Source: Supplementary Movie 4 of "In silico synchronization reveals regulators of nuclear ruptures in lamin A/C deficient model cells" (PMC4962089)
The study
The authors develop a live-imaging and tracking method to study spontaneous nuclear ruptures, that is, temporary losses of the barrier between nucleus and cytoplasm, in cells lacking A-type lamins.

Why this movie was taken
It follows human HT-1080 fibrosarcoma cells in which LMNA (lamin A/C) was knocked out by CRISPR/Cas9 (HT-LKO), transfected with two reporters. mCherry-NLS is a freely moving protein imported into the nucleus; its distribution reports whether the nuclear barrier is intact. H2B-GFP is a histone firmly bound to chromatin and serves as the nuclear reference. Left panel: NLS (grey). Middle: H2B (grey). Right: merge, NLS in cyan and H2B in red, so overlap looks whitish. Spinning disk confocal, 20x dry lens, single optical sections. The printed clock runs from 0' to 238' (read as minutes) over 120 frames, about 2 min apart. No scale bar is visible in the two frames checked.

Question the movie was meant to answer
How do the two nuclear signals behave over about 4 h in a cell lacking lamin A/C, and what becomes of the cell?

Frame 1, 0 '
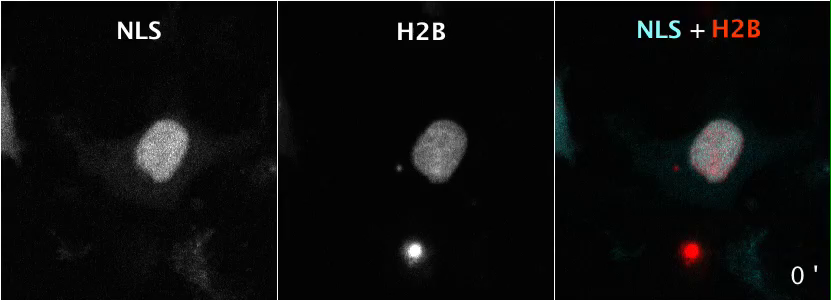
The nucleus of this HT-1080 cell is holding its barrier: importins carry mCherry-NLS in through the nuclear pores faster than it escapes, so the reporter is concentrated over the chromatin and only a faint haze fills the spread cytoplasm. That gradient needs both active import and a sealed envelope. H2B-GFP is locked into nucleosomes and should stay put if the envelope tears, so NLS spilling into the cytoplasm while H2B remains in place would report a rupture, and its return would report resealing and re-import.

Lamins A and C normally stiffen the lamina beneath the inner membrane. Without them, B-type lamins remain, but in other lamin-deficient cells the envelope has weak spots where pressure from the actin cytoskeleton can herniate and break it. The movie asks whether this happens here without any imposed injury.

The nucleus is a fairly smooth oval, but one pole narrows into a blunt bulge containing both reporters, possibly a weak site, though one optical section cannot establish that. A small H2B-positive dot beside the nucleus, without obvious NLS, could be a leaky micronucleus or debris. The intense, compact H2B body farther away, lacking NLS, is probably condensed chromatin from a dead cell.

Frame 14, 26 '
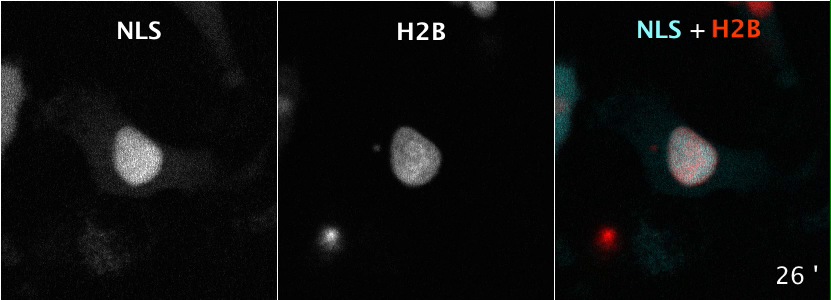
The nucleus keeps its barrier for these 26 minutes while the moving cell reshapes it. mCherry-NLS stays concentrated over the H2B-labelled chromatin at a steady ratio to the cytoplasm; the small rise in nuclear signal is shared by H2B, so it reflects focus or a rounder nucleus rather than extra import. The blunt bulge smooths out within about 8 minutes without visible leakage, which argues against a lasting weak site there.

The nucleus then rounds, and by 26' it tapers at one end and flattens where the cell margin curves in close to it, between two cytoplasmic arms. Probably cortical actin presses on a nucleus softened by the loss of lamin A/C, so deformation alone does not break it here.

The H2B dot has stayed beside the nucleus, still without NLS enrichment, favouring a leaky micronucleus over debris. In one neighbour entering view, NLS fills the body around a small, compact H2B mass, which fits a mitotic or dying cell better than a ruptured interphase nucleus. A second H2B-positive neighbour is too cut off to judge.

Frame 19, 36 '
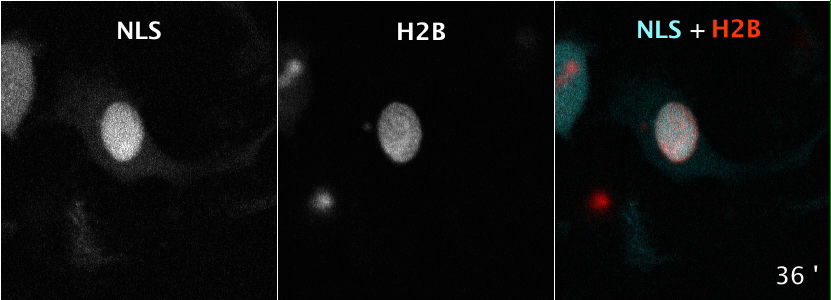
The nucleus recovers from its squeeze with its barrier still closed. Its tapered, flattened outline sharpens to a corner at about 28-30', then relaxes over the next few minutes into a smooth oval by 36'. mCherry-NLS stays concentrated over the H2B throughout, with no surge into the cytoplasm, even at the corner, where membrane strain might be expected to be greatest. Meanwhile the cell draws one arm into a thinner, curved process, leaving the nucleus at the broader base of the opposite arm. Probably cortical and perinuclear actin redistributed as the cell changed shape, easing the local load. B-type lamins and chromatin may supply the remaining recoil.

The H2B dot keeps its place beside the nucleus, again fitting a leaky micronucleus carried in this cell.

As more of the large neighbour comes into view, NLS fills its rounded body around a compact, bar-like H2B mass. Mitotic envelope breakdown is therefore likely there, though a dying cell remains possible.

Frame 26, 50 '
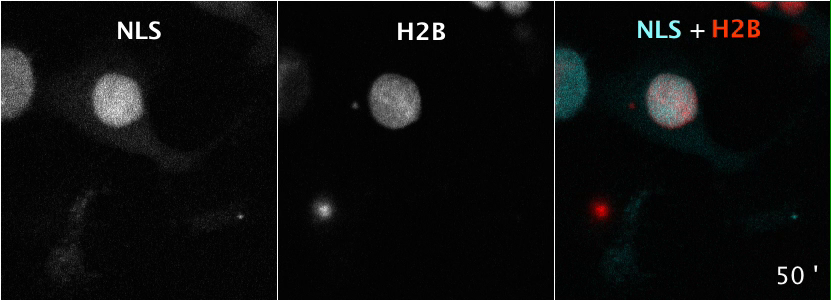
The cell withdraws its long curved process while its nucleus moves away from it, still sealed. The far part of the process fades and shortens to a stub as the opposite side stays broad, so the process now looks like a retracting tail, probably driven by actomyosin contraction, although part may simply have left the optical section.

Over about 8-10 minutes the nucleus changes from an oval to a nearly round profile with a blunt corner facing the tail and inward-curving cell edge, presumably a local load on the soft envelope. mCherry-NLS stays concentrated over the H2B with no cytoplasmic surge, so this second cornering also passes without a detectable rupture.

The H2B dot travels with the nucleus while the bright body outside the cell lags behind, strengthening the micronucleus interpretation. The neighbour's H2B bar leaves view with NLS still filling its rounded body, so mitosis remains unconfirmed. Two adjoining H2B-bright nuclei or lobes now enter. Their NLS is faint but more than twice as strong inside the nucleus as around it, so they probably express little reporter behind an intact barrier.

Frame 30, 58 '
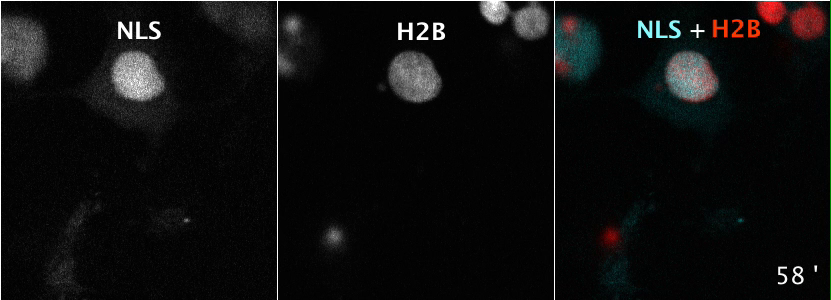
The nucleus starts to pouch out on one side while its barrier still holds. The blunt corner facing the retracting tail sharpens over the last 4 minutes or so into a shoulder set off by a shallow notch. Both mCherry-NLS and H2B fill it, so this is a chromatin-containing bulge rather than an emptied bleb. NLS stays concentrated in the nucleus without a cytoplasmic surge, so there is still no detectable rupture. Probably contractile actin or cortical tension is indenting an envelope that lacks lamin A/C, though the frames do not show the force.

Meanwhile the cell becomes more compact: the old tail fades further, and the arm on the opposite side thins into a fine strand, probably a retraction fibre. The H2B dot still travels with the nucleus, now dimmer, perhaps through focus.

As more of the rounded neighbour enters view, its H2B lies in at least two separate masses while NLS fills the cell. That fits chromosome segregation in mitosis, although misplaced chromosomes or death-related fragmentation remain possible.

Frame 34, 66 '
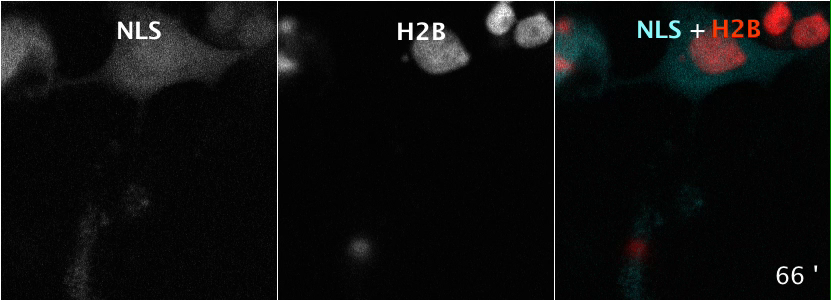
The nuclear barrier now fails: this is the first clear rupture. At 60' mCherry-NLS is still about seven times as concentrated over the chromatin as in the cytoplasm. By 62' this has fallen to about 2.5-fold as the cytoplasm brightens, and by 64' to about 1.5-fold. A hole large enough for the reporter to diffuse out faster than importins can return it would explain this speed. H2B-GFP stays in an uncondensed, well-outlined nucleus at unchanged brightness, which argues against mitotic envelope breakdown or simple loss of focus. There is no re-accumulation by 66', so resealing is not yet evident.

The shoulder sharpens to a point by 60', just before the leak, and becomes a chromatin-filled nub by 66'. In other cancer cells, B-type lamins thin out where the envelope curves sharply, which favours rupture [PMC8928808]. Probably the envelope tore there, but the exit site is not resolved. Chromatin may be pushing into the gap.

The released reporter now reveals a tapering cytoplasmic arm toward the H2B-bright neighbours; some of its apparent extension may be this new filling. The micronucleus-like dot stays alongside.

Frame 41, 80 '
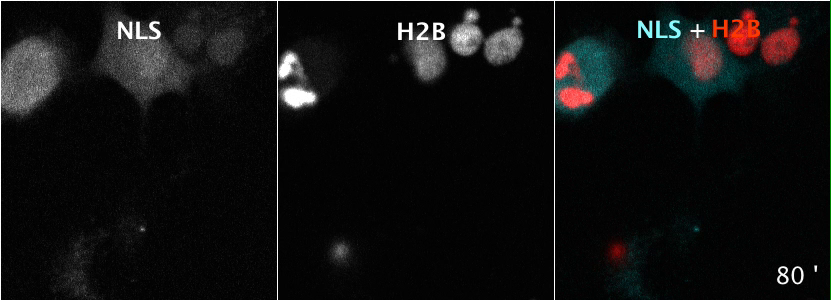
The ruptured nucleus holds only a weak gradient through this interval, though re-import may be starting by its end. mCherry-NLS stays about 1.4 times the cytoplasmic level, lowest around 70-72', then edges up to about 1.5 by 80'. Nuclear NLS also gains on H2B, by roughly a quarter between 70' and 80'. Closure of the tear may therefore have begun in the 70s, but a compacting cell also raises the signal everywhere, so the moment of sealing cannot be read. H2B-GFP stays in an uncondensed nucleus, without signs of mitosis or death.

The chromatin-filled point persists to about 72', then has gone by 76', leaving a smoother, narrower outline where the nucleus is unobstructed. Probably the local load eased as the cell lost its long side strand and drew in its arms. The relaxed shape has not yet restored the barrier.

The two H2B-bright neighbours keep faint NLS in their nuclei, and each carries a small H2B-positive bud or micronucleus.

The rounded neighbour now shows separate condensed masses joined by fainter chromatin, with NLS throughout the cell. They barely separate from 76' to 80', suggesting an abnormal mitosis with bridging or misplaced chromosomes.

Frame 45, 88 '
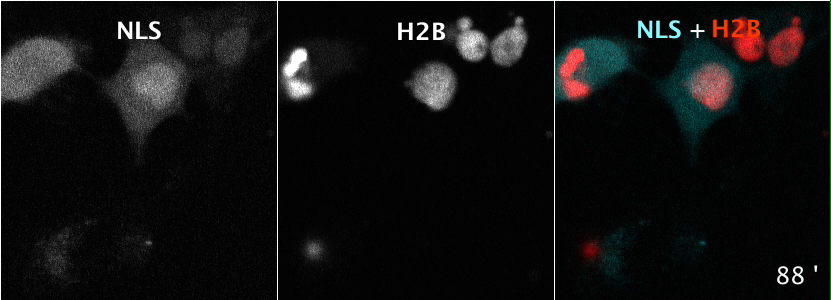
The ruptured nucleus begins to recover its barrier. The nucleus-to-cytoplasm ratio of mCherry-NLS, about 1.5 at 80', rises to 1.75-1.9 by 82-84' and about 2.2 by 88', while the cytoplasm remains well filled. Import now outpaces leakage, so the tear has probably resealed, or at least narrowed, about 20 minutes after the spill. Recovery is still partial: the ratio was about seven before the rupture. In other cells BAF and ESCRT-III help close such holes [PMC8657813]; neither is labelled here. H2B brightens alongside, so sharper focus adds to the contrast, but the cytoplasm dims slightly over the same minutes, as expected if reporter is moving back in.

The nucleus moves toward the base of the lengthening arm and rounds up. A small H2B-positive point appears on its side from 84', where the micronucleus-like dot had been nearby; this could be a new chromatin bulge or the dot pressed against the nucleus.

The neighbour's condensed chromatin masses move closer instead of separating, while its rounded body tapers toward this cell. NLS still fills it, so failed segregation with mitotic exit is possible, but no rebuilt nucleus is visible.

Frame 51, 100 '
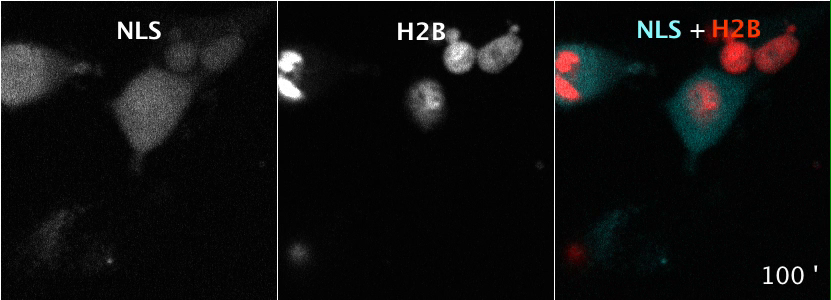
The nucleus loses its barrier a second time after a brief, partial recovery, and this loss looks more like entry into mitosis than another tear. mCherry-NLS enrichment peaks at about 2.3 times the cytoplasm at 92-94', far below its pre-rupture level, slips slightly by 96', and falls to about 1.6 at 98' and 1.3 at 100' as the cytoplasm brightens.

The chromatin changes first. From 92', while NLS is still enriched, H2B becomes about a third coarser in texture than at any earlier time, as the neighbouring nuclei stay unchanged. By 100' it is patchy, with bright clumps in a less defined nucleus. The cell also draws in its arms and becomes compact. Condensing prophase chromatin followed by programmed envelope breakdown would give this order.

A repeat tear under local load remains possible: a notch cuts into one side at 92', and the outline stays irregular through 96'. Part of the nucleus leaving focus could also add to the patchiness at 100'.

The neighbour keeps condensed H2B masses in an NLS-filled body and pushes out small knobs toward this cell, so mitotic exit still isn't evident.

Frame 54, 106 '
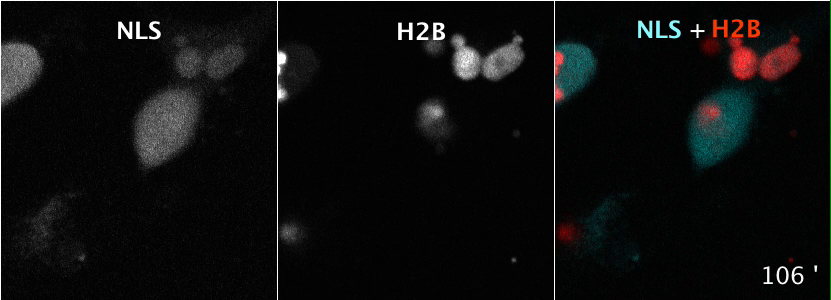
The cell now rounds up with its nuclear barrier still open, which strengthens the case for mitotic entry over a simple second rupture. Between 100' and 104' it loses its last thin processes, and by 106' it is a compact, smooth-edged body with only a blunt point left. mCherry-NLS fills it almost evenly, with no sign of re-import.

H2B-GFP, clumpy but still nucleus-sized at 100', shrinks to a small, off-centre bright patch with a fainter haze beside it. Chromosomes condensing and gathering could produce this, as could the chromatin tilting or rising out of the section as the cell rounds. I see no distinct chromosomes or metaphase plate. Cell contraction before death also remains possible, though there is no blebbing or fragmentation.

The mitotic-looking neighbour withdraws its knobs and rounds again. Its H2B again resolves into three condensed pieces by 104', as it did around 80', so the arrangement persists. Misplaced chromosomes or fragmentation fit better than clean segregation.

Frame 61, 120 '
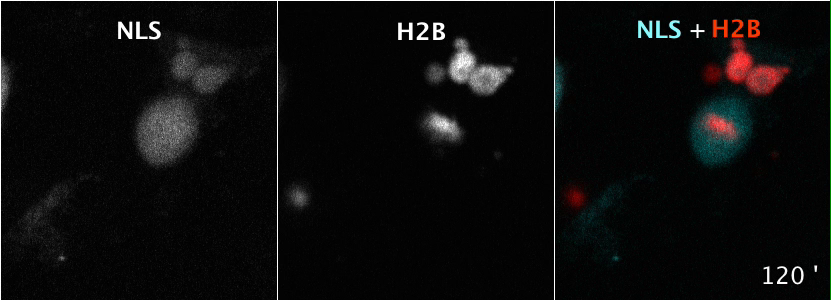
The cell is in mitosis and gathers its chromosomes into a metaphase-like plate. H2B-GFP, a compact patch with a dim haze at 106', brightens as the haze joins it or fades. It lengthens from about 110-112' and forms a dense, slightly ragged bar across the rounding cell by 116-120'. Probably spindle microtubules are capturing kinetochores and aligning the chromosomes. mCherry-NLS still fills the cell evenly, as expected with no envelope to import across, and the last blunt point is absorbed by 120', consistent with mitotic cortical rounding.

The plate makes programmed envelope breakdown the best explanation of the barrier loss from about 96', unlike the 62' rupture, in which H2B kept an interphase nucleus and NLS later returned. The plate has not split, and a very faint H2B trace off it could be a misaligned fragment or the old micronucleus.

One H2B-bright neighbouring nucleus is drawn out toward its bud, without a clear loss of its faint NLS enrichment. The other mitotic-looking neighbour's chromatin leaves view, so its fate stays unknown.

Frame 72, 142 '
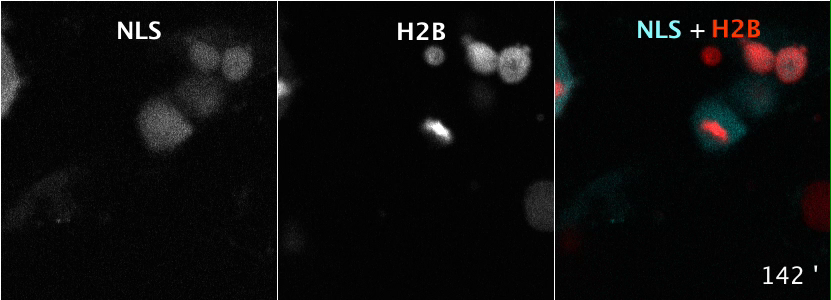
The cell divides, which confirms that its second barrier loss was mitotic. The metaphase plate holds until about 132', blurring as neighbouring nuclei also lose focus, so its fading isn't decondensation. At 134' H2B-GFP resolves into two faint masses, consistent with anaphase about 35 minutes after the barrier was lost: cohesin is cleaved and the spindle pulls the sister chromatids apart. A second, dimmer cell body already lies beside the first at 136', and by 140-142' a dark cleft separates them, so the actomyosin furrow has ingressed within roughly 8 minutes of anaphase. The corner on the sharper daughter faces its sister, probably where an intercellular bridge remains, though none is resolved.

That daughter keeps a dense chromatin bar with mCherry-NLS spread through its cytoplasm, so no import-competent envelope is evident yet. Its sister's H2B is faint and out of focus, so equal segregation and freedom from bridges can't be judged.

The other mitotic-looking neighbour returns to view with compact H2B in an NLS-filled body, so it still shows no mitotic exit.

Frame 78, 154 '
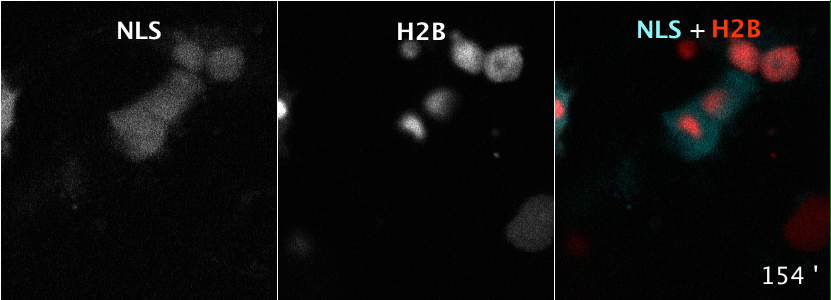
The daughters are leaving mitosis and starting to spread, but neither has rebuilt a working nuclear barrier. In the sharper one, the dense H2B bar bends by 146-150', its hollow facing away from the sister. That is how telophase chromatin commonly curves around the spindle pole. By 154' it is shorter and dimmer, probably early decondensation, though a focal shift could contribute.

The sister's H2B brightens from about 146' as a soft oval coming into focus, so this daughter did receive chromatin; equal shares still can't be judged, and no bridge is evident. The two masses draw closer by 154', possibly as the cells relax from spindle elongation.

From 150' both cells become more angular, and the sister elongates toward the H2B-bright neighbours, fitting renewed adhesion. mCherry-NLS remains nearly even in both, about 20 minutes after anaphase, so envelope sealing or re-import is incomplete; that alone is not a rupture. The other mitotic-looking neighbour keeps compact H2B in an NLS-filled body.

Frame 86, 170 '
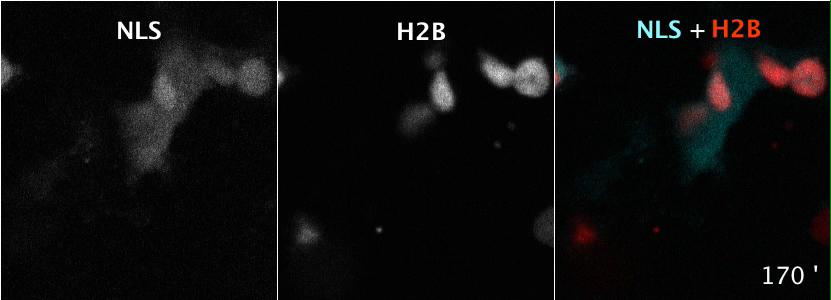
One daughter has rebuilt a working nuclear barrier. In the daughter beside the H2B-bright neighbours, mCherry-NLS is nearly even at 154-160', faintly enriched over the chromatin by 162-164' and clearly so by 168-170', about 30-35 minutes after anaphase. Its membrane must now be sealed well enough, with functioning pores, for import to outpace leakage. H2B-GFP grows larger and better outlined, fitting decondensation, although this nucleus also comes into focus. The other daughter's chromatin blurs as it leaves the section, so its faint NLS can't show whether its barrier is still open.

Both cells respread, with ragged, pointed margins suggesting renewed adhesion. The new nucleus stretches from rounded to teardrop-shaped by 168-170' along the cell edge without losing NLS, so it tolerates this early strain. The adjoining H2B-bright nucleus flattens against the spreading daughter, then tapers, probably under crowding. The boundary between the daughters becomes hard to trace by 168-170'; overlap seems likelier than refusion, but one section can't exclude furrow regression.

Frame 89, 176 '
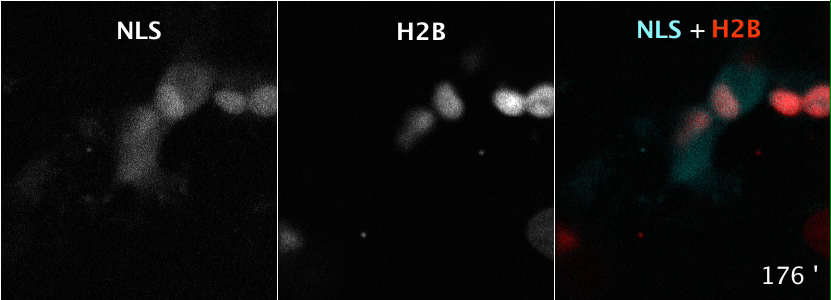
The two daughters separate into distinct cells again, and the rebuilt nucleus keeps its barrier. A narrow waist reappears between the cell bodies by 174-176', so the boundary lost at 168-170' was probably overlap, and furrow regression now looks unlikely. The daughter beside the H2B-bright neighbours draws into a smoother, rounder body, and a gap opens where it had touched them. Its nucleus relaxes from a teardrop to an oval, with mCherry-NLS still enriched over the chromatin. The adjoining neighbour's nucleus also loses its taper as the daughter pulls back, supporting compression by crowding.

The other daughter's H2B sharpens into an elongated nucleus close to its sister's, largely as it returns to focus. NLS there remains nearly level with the cytoplasm. Its barrier may be lagging about 40 minutes after anaphase, or may have failed, but out-of-focus cytoplasm could mask weak enrichment. This cell extends a faint, ragged margin away from its sister, probably lamellipodial spreading.

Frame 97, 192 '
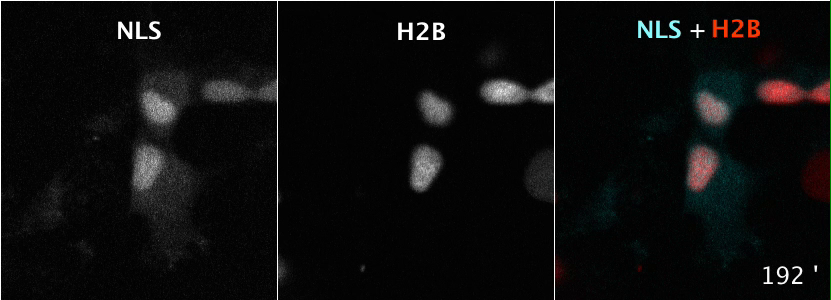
Both daughters now have working nuclear barriers. In the lagging one, mCherry-NLS is only faintly above the cytoplasm at 178', then clearly enriched over the chromatin by 180-182', about 46-48 minutes after anaphase. H2B sharpens at the same time, so better focus may have revealed enrichment that began earlier, and a true delay behind its sister can't be established. In both cells the nucleus-to-cytoplasm contrast grows to 192', fitting continued import, although thinning of the spreading cytoplasm would also dim its signal.

The daughters move apart: their nuclei separate and the cytoplasm between them narrows, probably as adhesion and traction pull the cells in opposite directions. The lagging daughter spreads a broad, ragged margin and its nucleus becomes wedge-shaped at the cell edge, while its sister's nucleus develops a shallow dent. Neither deformation causes an NLS spill.

The H2B-bright neighbours stretch, with H2B and faint NLS tapering into a narrow neck between them. One lobed nucleus or a chromatin bridge now seems possible, rather than two merely touching nuclei.

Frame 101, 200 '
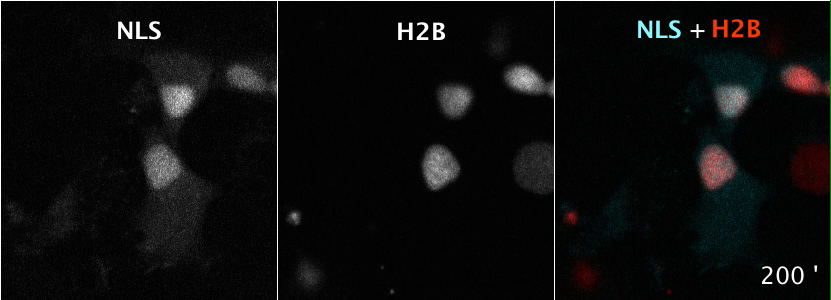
Both daughters keep their nuclear barriers while they polarise away from each other. mCherry-NLS stays concentrated over the H2B with no cytoplasmic surge. In the daughter beside the H2B-bright neighbours, NLS gains on H2B as the nucleus becomes more compact, fitting continued import, although a change in how the nucleus sits in the section could contribute.

Each cell spreads its cytoplasm away from its sister, leaving its nucleus near the shared side, where only a narrow, faint NLS-filled strip lies between them. This resembles two cells crawling apart with their nuclei at the rear; whether an intercellular bridge persists is unresolved.

The soft nuclei follow these changes. One loses its dent and becomes a wedge narrowing toward the sister by 198-200'. The other broadens from its wedge by 196', then forms a blunt corner at the inward-curving cell edge. Probably cortical tension and traction shape both, yet neither leaks.

The H2B-bright neighbour's visible lobe tilts and plumps up but keeps its chromatin neck, supporting a lasting connection.

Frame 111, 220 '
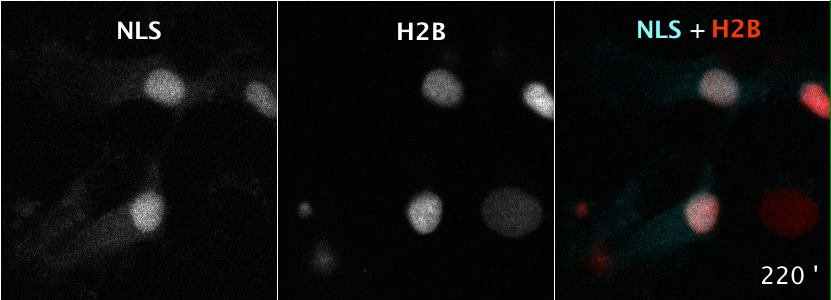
The daughters pull apart until only a fine filament joins them, and both nuclei stay sealed. The shared strip of NLS-filled cytoplasm stretches into a thin strand by 214-216'. Between 214' and 220' the distance between the nuclei grows by about 60%, and the strand draws down to a very faint filament above a tapered stub on the daughter farther from the H2B-bright neighbours. The jump fits a sudden yielding of the connection or of adhesions, about 85 minutes after anaphase. The filament could be an intercellular bridge not yet cut by ESCRT-III, or a retraction fibre left after separation. The strand carries no visible H2B, which argues against a chromatin bridge.

That daughter's nucleus elongates in line with the strand into a rod by 216', then rounds within about 4 minutes of the pull easing, suggesting elastic recoil even without lamin A/C. Meanwhile its cytoplasm narrows into a long arm. Its sister's wedge-shaped nucleus becomes oval as that cell spreads crosswise. NLS never spills.

The large, H2B-dim neighbour shows NLS in neither nucleus nor surrounding cytoplasm, so it probably lacks the reporter, and its barrier cannot be judged.

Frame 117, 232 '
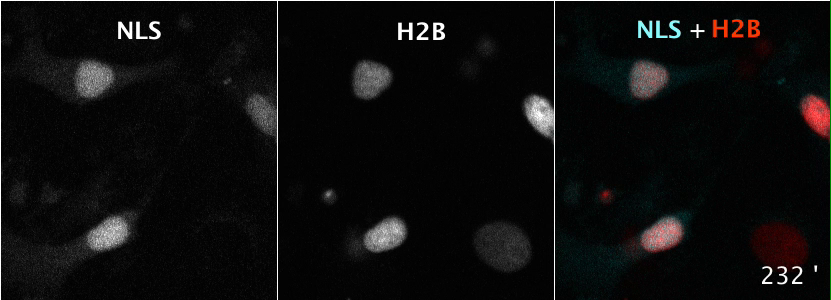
Both daughters keep crawling away from where they divided, and their soft nuclei deform without leaking. mCherry-NLS stays concentrated over the H2B in both, so neither barrier fails.

The daughter nearer the H2B-bright neighbour pulls its nucleus away from that cell. The nucleus becomes box-like and broader in section at 224', stretches along the direction of travel by 226', then shortens into a rounded wedge by 228-232', narrowing the cytoplasm behind it into a tail. Its NLS dims as it broadens, but the summed nuclear signal holds and the cytoplasm does not brighten. Spreading or tilting within the section explains this better than a leak. Bright NLS specks beyond the tail may be fragments it left behind. Probably actomyosin tension pulls the nucleus forward and squeezes it.

Its sister's nucleus stays round until about 228', then elongates along the long arm by 230-232', so its earlier rounding was temporary.

A very faint filament still trails from this daughter's stub toward its sister's tail, lengthening as the cells part. It could be a retraction fibre or a remaining intercellular bridge.

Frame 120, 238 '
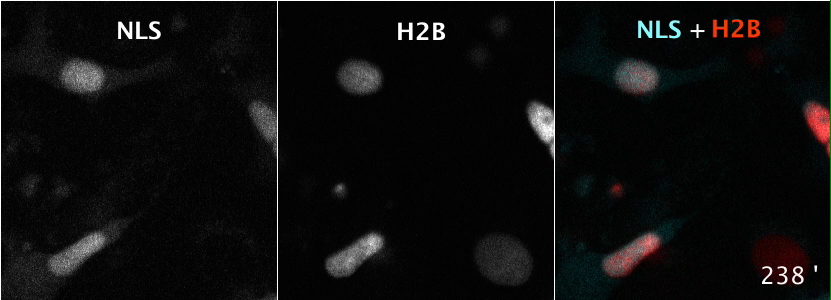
The daughter with the long arm draws its nucleus forward into that arm, and the soft nucleus stretches sharply without a clear rupture. It lengthens gradually to 236', then within about 2 minutes becomes a rod with a shallow waist, roughly a quarter longer. H2B is brighter at the trailing end, where chromatin may be more compacted or simply in better focus. Probably actomyosin pulls or squeezes the nucleus along the narrow cell. mCherry-NLS dims across the rod by 238', but H2B dims by a similar fraction as the nucleus spreads over a larger section. The cytoplasm shows nothing like the surge at 62'. Thinning or focus therefore explains the dimming better than a leak, although with the movie ending a small new one can't be excluded.

Its sister's nucleus relaxes from a wedge into a sealed oval. The H2B-bright neighbour shows a second lobe joined by a neck again, supporting a lasting connection.

Overall, this lamin A/C-null cell ruptured once detectably, partly rebuilt its nuclear gradient before mitosis, and divided into two daughters that survive to the end with strongly NLS-enriched nuclei.

